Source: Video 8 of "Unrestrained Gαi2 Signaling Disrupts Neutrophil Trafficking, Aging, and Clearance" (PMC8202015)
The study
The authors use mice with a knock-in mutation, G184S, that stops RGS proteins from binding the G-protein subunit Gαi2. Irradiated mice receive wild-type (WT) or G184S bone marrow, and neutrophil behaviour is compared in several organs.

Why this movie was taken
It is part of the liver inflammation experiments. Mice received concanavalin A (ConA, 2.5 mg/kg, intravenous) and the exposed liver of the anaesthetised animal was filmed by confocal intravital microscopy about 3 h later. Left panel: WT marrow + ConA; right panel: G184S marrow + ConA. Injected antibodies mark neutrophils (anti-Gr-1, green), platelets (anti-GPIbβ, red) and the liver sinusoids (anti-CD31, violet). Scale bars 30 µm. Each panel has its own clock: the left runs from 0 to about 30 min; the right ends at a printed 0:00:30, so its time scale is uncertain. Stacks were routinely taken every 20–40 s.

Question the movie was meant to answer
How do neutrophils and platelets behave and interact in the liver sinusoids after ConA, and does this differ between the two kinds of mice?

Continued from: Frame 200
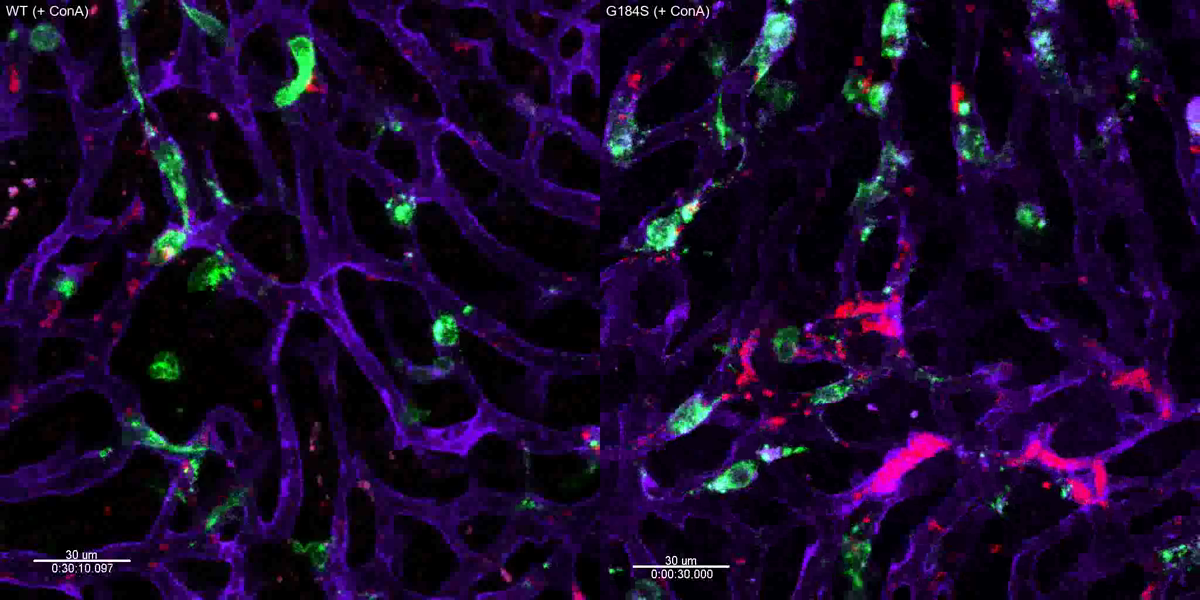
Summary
In inflamed liver, neutrophils nearly fill the sinusoids, where they adhere, crawl and meet platelets. Chemoattractant receptors signal through Gαi2; RGS proteins normally shorten that signal, and G184S escapes them. At 0:00, about three hours after ConA, the G184S field already held about twice the Gr-1-positive area and much larger platelet aggregates; WT platelets were mostly single or in small clusters.

In WT, one neutrophil crawled about 14 µm by 5:00, slowed, then stalled from about 8:00 to the end. A weakly Gr-1-positive cell travelled about 25 µm by 10:55, then met a lodged neighbour; another turned through a junction around 14:24. A third swung back and forth, most strongly from 19:06. Platelets collected behind the stalled cell for over 15 minutes, then cleared within about half a minute (just after 21:59).

In G184S, many neutrophils reshaped in place, but some crawled. One left the central platelets around printed 0:07, returned, and left again by 0:28; another ran about 40 µm in five scans. The largest aggregates stayed anchored throughout while smaller ones remodelled. Actin protrusion, adhesion and myosin contraction probably drove these movements, though none was labelled.

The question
The movie answers partly. In both livers, neutrophils lodge, crawl and reshape, and platelet contact is often brief. The clearest difference is present from the first frame: G184S has greater neutrophil crowding and large, persistent platelet aggregates, still anchored at 10:55, 17:08, 25:01 and 30:10. WT platelets also accumulate, but the largest cluster reached only about a quarter of the area of the largest G184S aggregates (roughly 60 against 200 µm²) and dispersed. G184S neutrophils still polarise and can leave platelets, so the mutation does not abolish movement. The aggregates could begin in the platelets themselves: platelets lacking RGS10 aggregate more strongly (PMC5102365). Speed, flow and arrest duration cannot be compared, because the G184S clock counts scans; about 31 scans at 20–40 s would span only 10–20 min. That field also drifts by nearly 30 µm. One field per genotype, with no ConA-free control, cannot establish a general effect or its cellular origin.

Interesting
1. A WT neutrophil near a junction switched front and rear about every 100 s (19:06–30:10), swinging roughly 5–10 µm, with smaller swings from about 5:00, even when visible platelets left. A neighbouring neutrophil and the vessel wall did not swing with it. A Rho-GTPase polarity oscillator or competing chemokine cues could explain this. The rhythm is clear, although scans every 27 s sample it coarsely; its cause is unknown. Test with actin or Cdc42 reporters and chemokine-receptor blockade, with flow tracking.

2. The tailed WT neutrophil lost a tail swelling by about 10:55 and a small bead around 19:06, and stayed arrested after its platelets departed (23:12, 26:14). Integrins may hold it. Activated platelets can make neutrophils release vesicles through PSGL-1 and GPIbα (PMC5116072), so platelets might promote shedding; simple tearing during rear release is as likely. The separation is clear, its cause speculative. Test with Mac-1, LFA-1 or PSGL-1 blockade and a membrane reporter.

3. Weakly Gr-1-positive WT cells made some of the fastest runs (10:55, 14:24). A widely used Gr-1 antibody, RB6-8C5, binds Ly6C as well as Ly6G and also depletes monocytes (PMC4220669), so if that clone was used these could be monocytes; depth could also dim them. This is speculative. Test with Ly6G-specific labelling and a CCR2 reporter, tracking each population separately.

